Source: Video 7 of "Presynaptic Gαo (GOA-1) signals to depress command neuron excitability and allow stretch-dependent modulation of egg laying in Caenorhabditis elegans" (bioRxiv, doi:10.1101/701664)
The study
The authors alter signalling by the inhibitory G protein Gαo (GOA-1) in chosen cells of the Caenorhabditis elegans egg-laying circuit, and measure calcium and egg laying. The two HSN neurons synapse onto the egg-laying vulval muscles.

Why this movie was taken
It shows vulval muscle calcium in a transgenic adult expressing Pertussis Toxin, which blocks Gαo, in the HSNs from the tph-1 promoter. A wild-type control is in another movie. The vulval muscles express GCaMP5 (brighter when calcium rises) and mCherry (reference) from the unc-103e promoter. The GCaMP5:mCherry ratio is shown in colour (red high, blue low; bar at right) over a grey image of the worm. It opens with a title card, then a single panel. The animal, about 24 h past late L4, moves freely between a coverslip and agar; the stage and focus are adjusted by hand. The caption puts head left, tail right, but posture changes. Confocal, recorded at about 20 frames per second; playback speed and scale are not given.

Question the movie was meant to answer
How does vulval muscle calcium behave over time in this animal, where in the muscles does it change, and how does it relate to any egg release?

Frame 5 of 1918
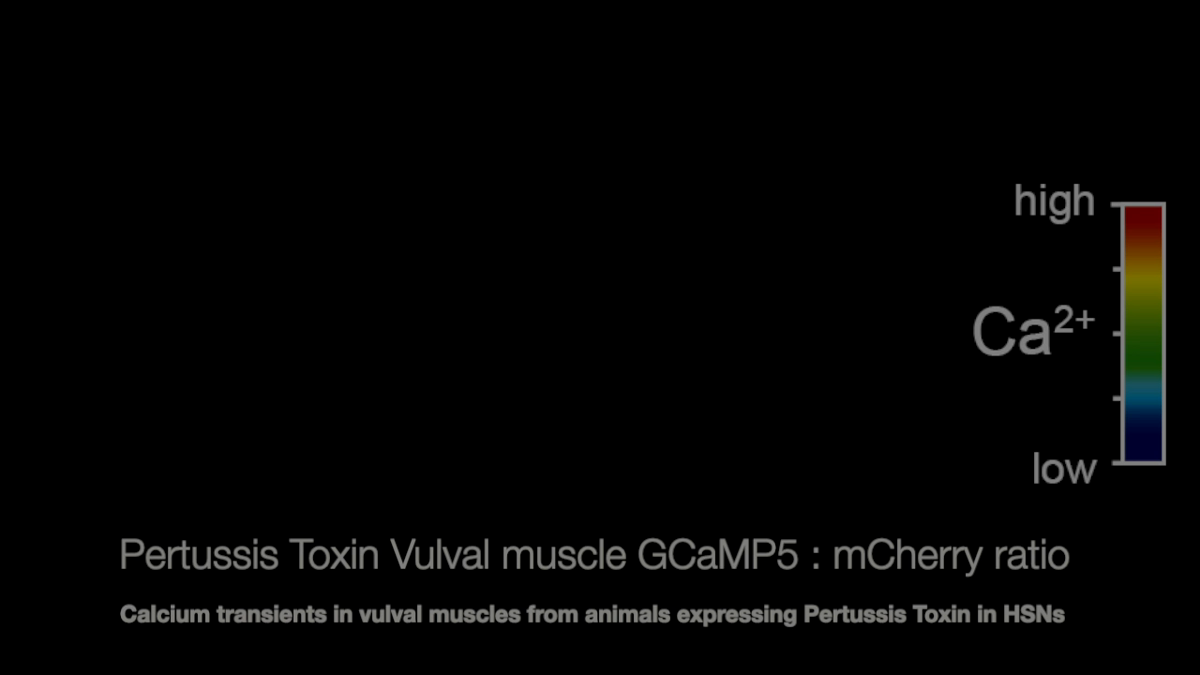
The egg-laying circuit of the adult *C. elegans* hermaphrodite opens the vulva through sets of vulval muscles placed anterior and posterior to the slit. The paired HSN neurons synapse onto these muscles and, in earlier work, release serotonin and neuropeptides that make them more excitable, while cholinergic VC neurons and locomotion-linked input add timing. Other studies distinguish weak "twitches", confined to some of the muscle, from strong transients in which anterior and posterior cells contract together and can expel an egg. Wild-type worms alternate long quiet periods with short bouts of laying.

Gαo normally restrains HSN excitability and transmitter release. Pertussis Toxin ADP-ribosylates Gαo so that receptors can no longer activate it, which should remove this brake in the HSNs while leaving Gαo in the muscles untouched. Any altered muscle calcium would then probably reflect changed HSN output, though the tph-1 promoter can also be active in other serotonergic neurons.

No animal is visible yet: the title card shows only the ratio scale, so resting calcium, muscle state and egg load are unknown. Because GCaMP5 is divided by mCherry, later ratio increases should report calcium more than muscle movement or focus drift.

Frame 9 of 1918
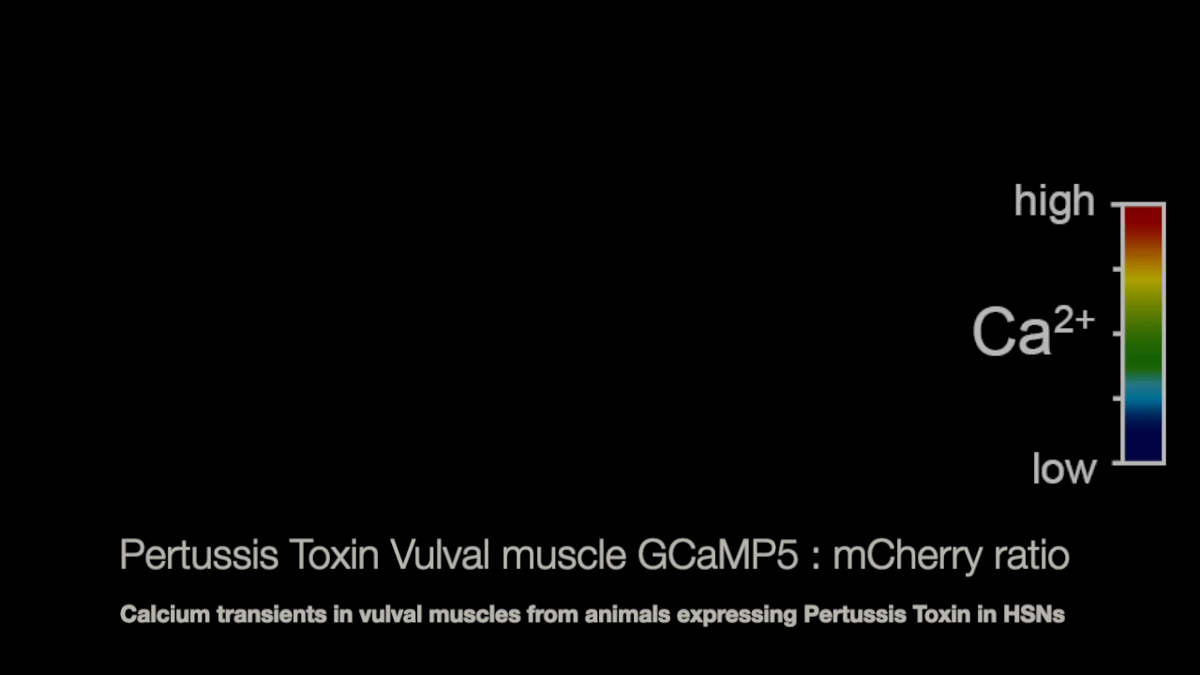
The vulval muscles and the worm are still not in view, so nothing can yet be said about their calcium, their contraction or the state of the uterus. The title card is only fading in, and the brightening of the scale is a display effect, not a rise in GCaMP5:mCherry ratio.

The scale runs from low to high without numbers, so this movie can show when and where calcium rises within the muscles and how events compare with one another, but not absolute calcium concentrations. Once the animal appears, the useful first reading will be whether the muscles rest at low ratio between transients or are already active, as might be expected if HSNs freed from Gαo inhibition release transmitter more continuously.

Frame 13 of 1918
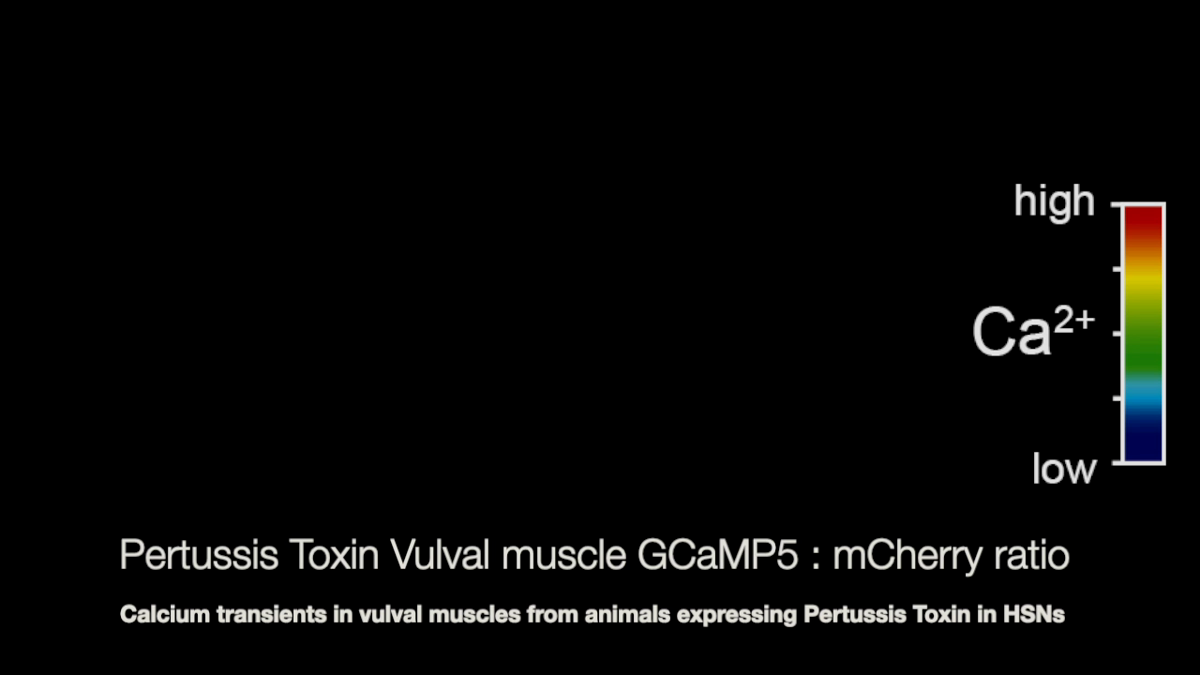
The egg-laying circuit is still out of sight: the title card continues to brighten, and no vulval muscle, uterus or egg has appeared, so this interval says nothing about calcium or contraction.

One limit on what follows is worth setting now. GCaMP5 sits in the vulval muscles and not in the HSNs, so the movie will report the muscles' response to Pertussis Toxin, and any change in HSN firing or release has to be inferred. The toxin is also made from a transgene rather than applied acutely, so the HSNs have probably been without normal Gαo signalling for a long time before recording. If that makes the worm lay eggs early, its uterus may hold few eggs, and strong muscle transients could then occur without an egg to expel. Muscle calcium and egg release therefore need to be judged separately.

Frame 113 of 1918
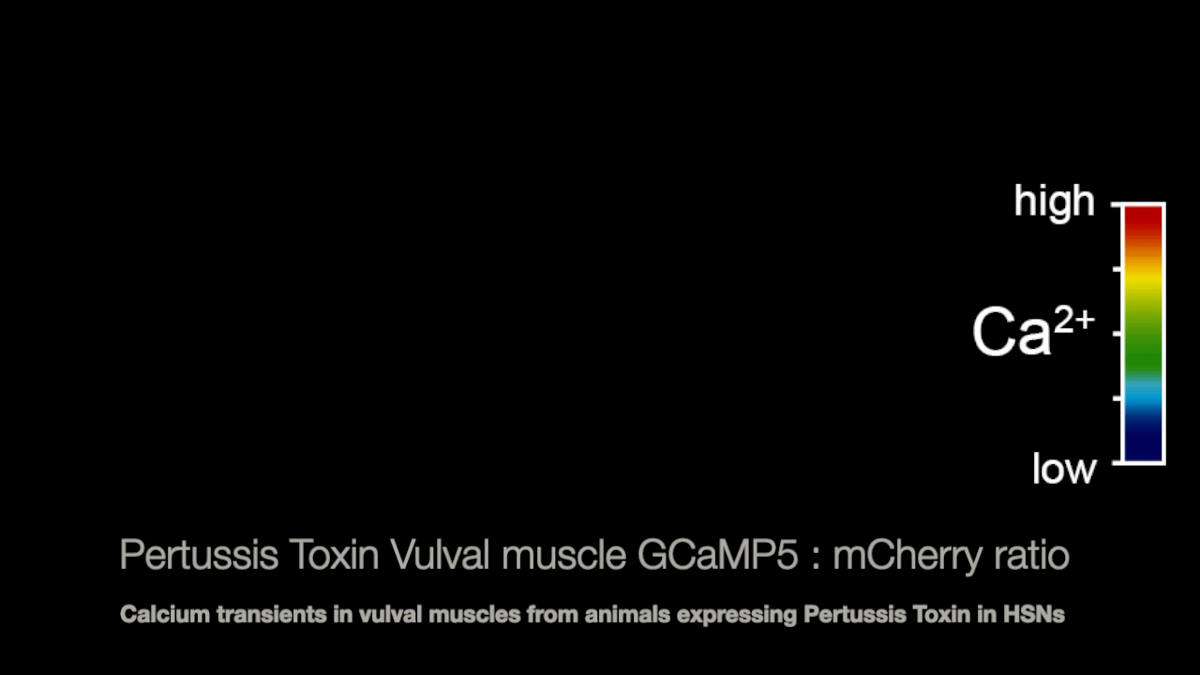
The vulval muscles are still not in view, so this interval gives no evidence about calcium, contraction or egg release. The title text is fading while the ratio scale stays, which suggests the recording is about to start.

When the animal appears, two comparisons should help separate possible effects of HSNs lacking Gαo inhibition. If the HSNs mainly raise muscle excitability, transients should come often, and the anterior and posterior muscles should frequently rise together rather than in one part only. If the muscles instead receive steady drive, their ratio might stay raised between transients. Rhythmic activity timed to body bends would point to locomotion-linked input still pacing the muscles, with HSN output setting how strongly they respond. These are expectations, not observations, and one animal without its wild-type control alongside cannot show that a given rate is abnormal.

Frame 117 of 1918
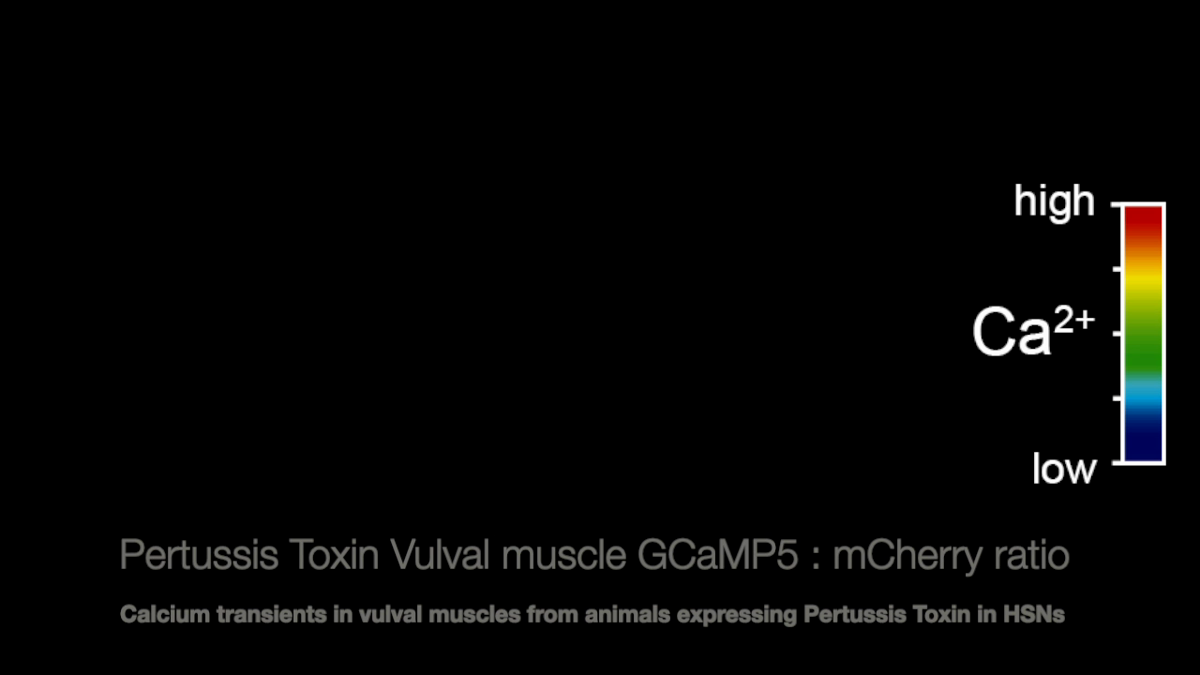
The vulval muscles, uterus and eggs remain out of view, so the state of the egg-laying circuit is still unknown. Only the title text has faded further, which says nothing about calcium.

One point will matter for reading the first muscle signal. GCaMP5 and mCherry are both driven by the unc-103e promoter, so the ratio can be read only where the muscles express them; the rest of the worm will appear only in the grey image. HSN and VC activity, and the stretch of the uterus by stored eggs, which in other work feeds back to promote muscle activity, will therefore have to be inferred from muscle calcium, posture and any visible eggs.

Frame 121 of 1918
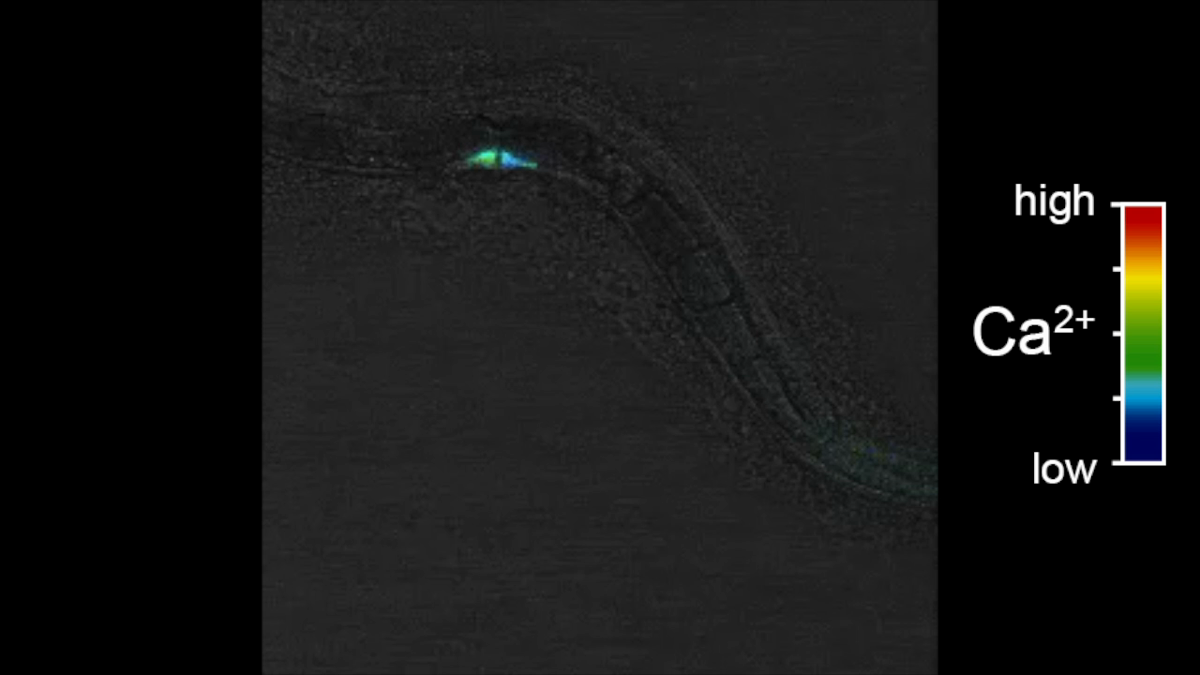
The vulval muscles enter view essentially at rest. They form two wedges separated by the slit, and both read in the lower third of the scale; if the caption's orientation holds, the anterior group is only slightly higher than the posterior. Neither approaches the top of the scale, and no egg is at the opening, so this is not a strong, joint transient.

So small an asymmetry could be a fading weak twitch, a difference in resting level, or the angle at which each group is seen; one moment cannot distinguish them. What it does show is that HSNs lacking Gαo inhibition are not holding the muscles strongly active at this moment.

The body bends ventrally just behind the vulva, so locomotion-linked input could soon matter. The boxy outlines stacked in the posterior body are probably oocytes in the gonad arm, perhaps with an embryo among them; no crowd of eggs is evident beside the vulva, though egg load is not clear. The faint speckle near the tail end is probably low-signal ratio noise, not muscle calcium.

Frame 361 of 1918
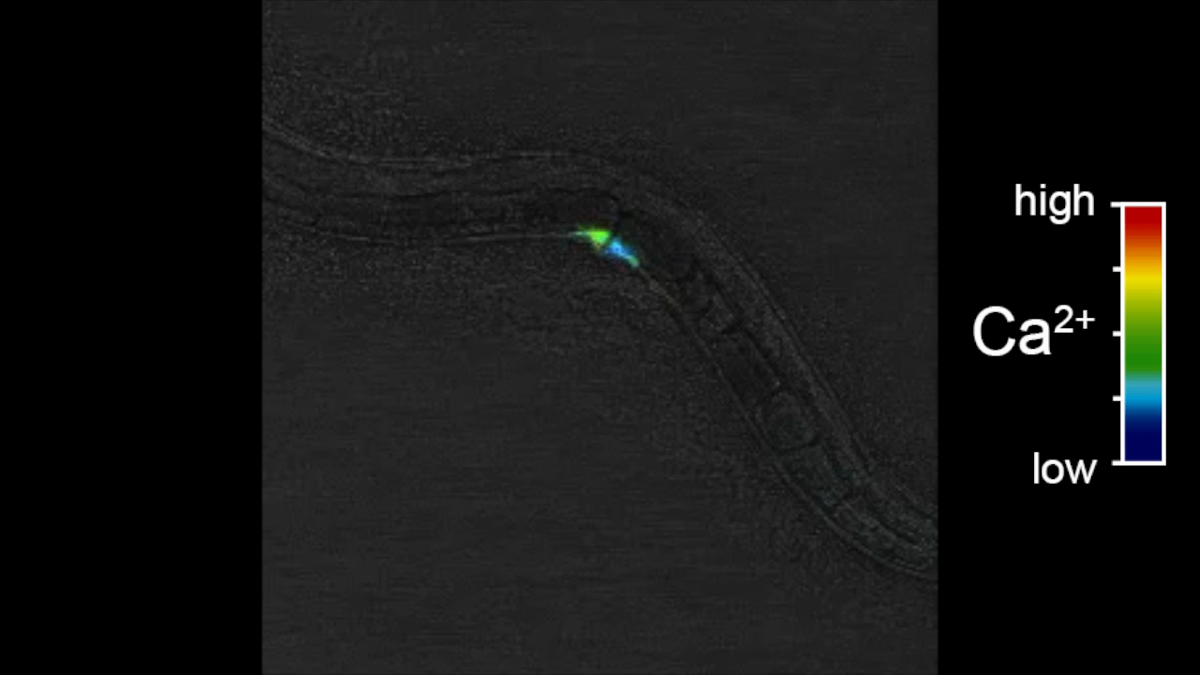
The vulval muscles produce a calcium transient that starts in the posterior group and then becomes much stronger and longer in the anterior one. Both groups rest low through most of the interval, with the anterior reading slightly higher throughout, so the first asymmetry was a small resting or viewing offset and not a twitch. The posterior group then rises first but only to about mid-scale. The anterior follows within a few frames, passes it and nears the top of the scale, most strongly beside the slit, while the posterior is already falling back to rest; by now the anterior group has nearly recovered too.

A signal concentrated at the slit and strong on one side is closer to the weak, non-expulsive twitches of earlier work, which are brightest at the ventral tips of the vm1 vulval muscles [PMC5142809], than to a full laying contraction; this view cannot separate vm1 from vm2.

The rise comes as the worm backs up and the vulva passes from the outside of one bend to the inside of a ventral bend, consistent with locomotion-linked excitation. HSNs lacking Gαo inhibition may make the muscles more responsive to it, but this single event cannot show that. No egg leaves the vulva. The tapering end glimpsed posteriorly supports the head-left orientation.

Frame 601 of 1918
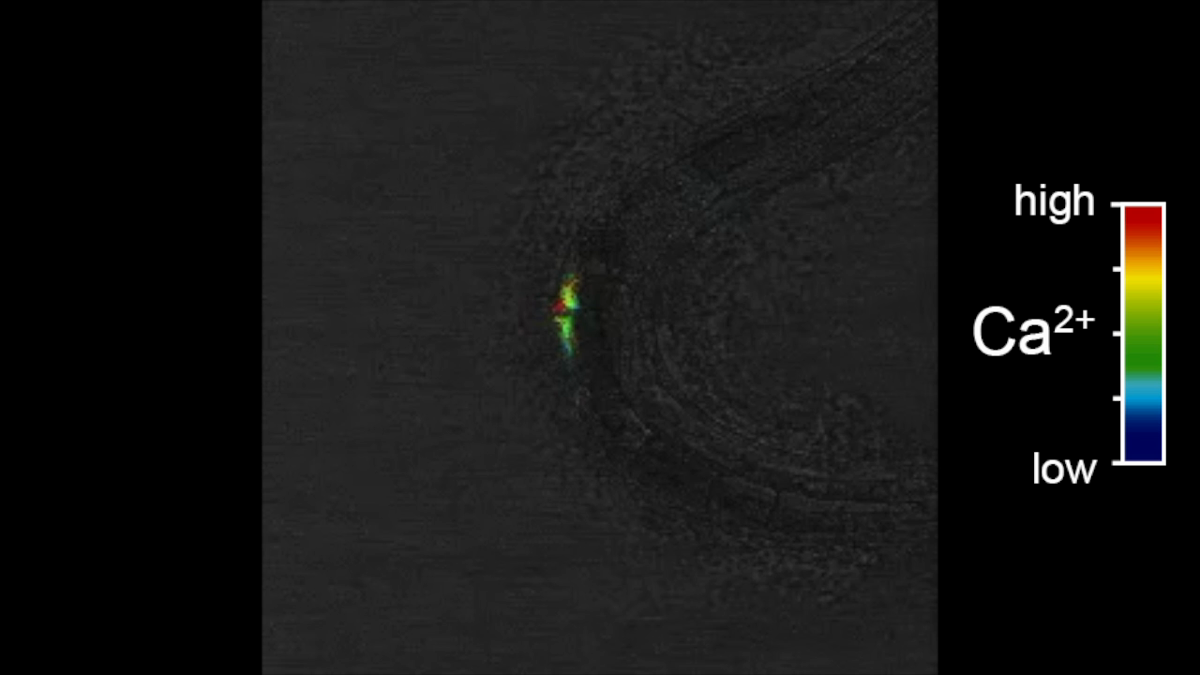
The vulval muscles finish recovering from the earlier transient, rest, and then begin a new one in the anterior group alone. Both sides settle near the bottom third of the scale; a slight anterior excess lingers, then disappears as the worm turns, which fits a resting or viewing offset and not ongoing activity. After this long quiet stretch the anterior muscles climb unevenly into the upper-middle range, highest beside the slit, while the posterior group edges up only a little and stays well below mid-scale.

This return to low calcium between events fits recurrent excitation better than a sustained plateau; HSNs lacking Gαo inhibition may keep the muscles ready to fire again. An anterior-only start also means that one side can be excited without the other. In earlier work the anterior and posterior muscles are not physically connected and are coordinated by the HSNs, which contact the arms of both [PMC6363226], so separate starts are not surprising.

The new rise comes as the worm crawls forward with the vulva on the outside of a deep bend, which weakens my earlier suggestion that ventral bending triggers it. The muscles are dim and blurred here, so the exact level is uncertain. No egg is seen leaving.

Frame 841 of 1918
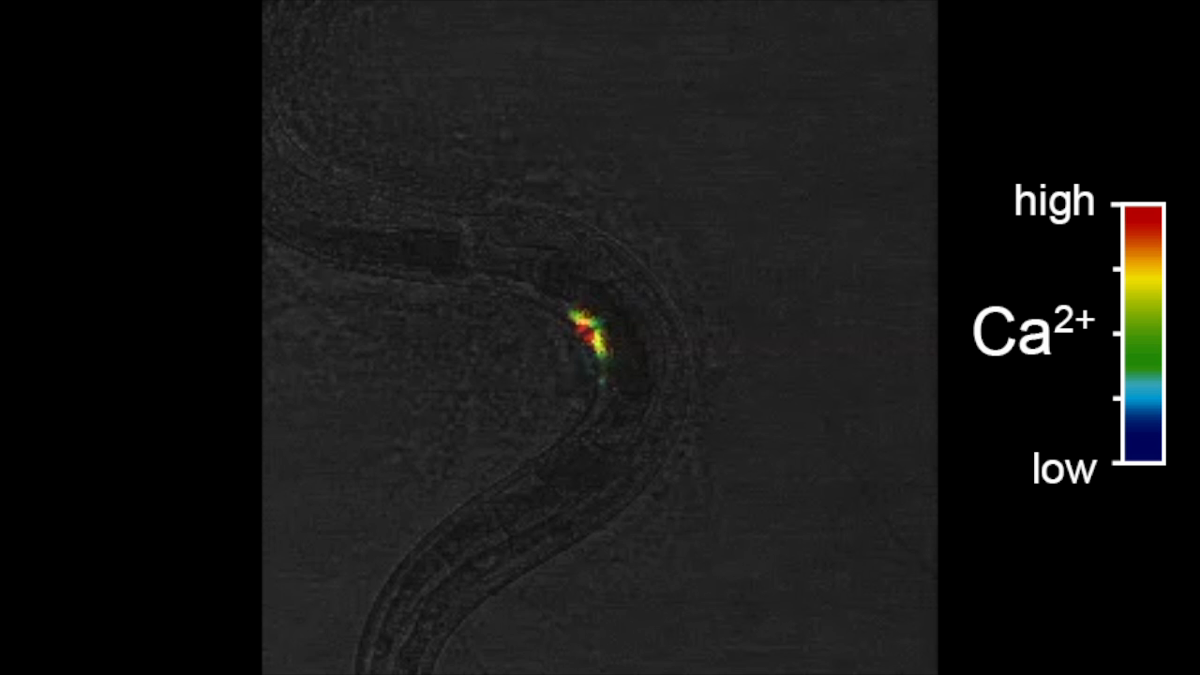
The vulval muscles turn the anterior-only signal into a second shared transient, recover, then fire a third. The anterior activity first sags while the posterior is still low; then the anterior climbs again and the posterior joins within about ten frames, after which both stay high together. The anterior group falls first this time while the posterior stays high, reversing the order of the first transient, so neither side is inherently slower to clear calcium. Both reach rest before the posterior muscles fire ahead of the anterior by about a dozen frames, and both end high, especially beside the slit.

Recurrent, largely shared excitation with full recovery between events fits muscles kept excitable by HSNs lacking Gαo inhibition, probably with a phasic input deciding when they fire. The second transient unfolds as the worm crawls forward, the third as it backs up, so the leading side may follow the direction in which the bending wave reaches the vulva; two events make this only a guess. The trough comes with the vulva on the outside of a bend, and the new rise as it enters the inside of a ventral one; the second transient also became shared only after the vulva had left the bend's apex. Locomotion pacing is therefore more plausible than my last note allowed.

Even at their peaks some of the muscle stays below the top of the scale, the two groups do not pull apart at the slit, and no egg leaves.

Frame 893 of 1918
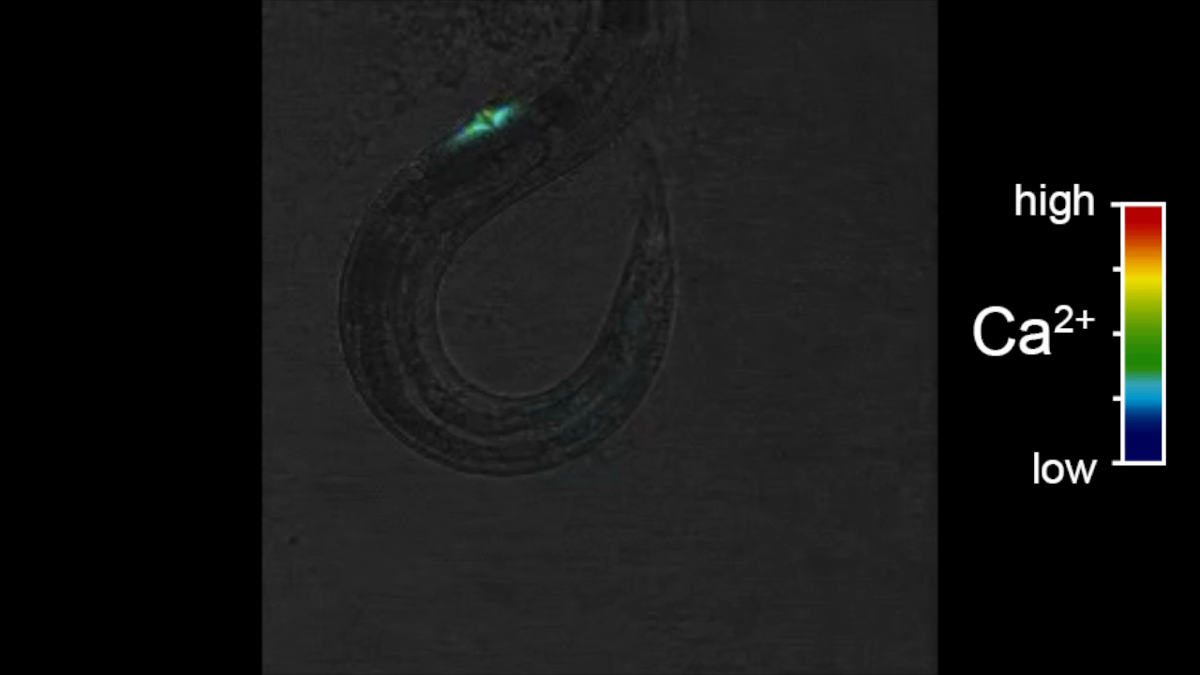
The vulval muscles end this third transient as they did the first two, recovering while relaxing. Both groups stay short and high while the vulva lies on the inside of the ventral bend, then fall steadily. The posterior group leads slightly, starting at its far end, while the anterior group and slit margin stay higher. By now both are at similar low ratios, apart from a small mid-scale remnant at the slit, and stretch into long wedges. Lengthening as calcium falls suggests that the earlier activity produced real contraction, though unbending of the body also extends these muscles.

The fall coincides with the vulva leaving the ventral bend and nearing the outside of the next one, strengthening the case for locomotion-linked pacing. The tail leads, so the worm appears to be reversing. HSNs without Gαo inhibition may keep the muscles responsive to each such input, with calcium clearance still intact. Despite the joint contraction, no egg emerges.

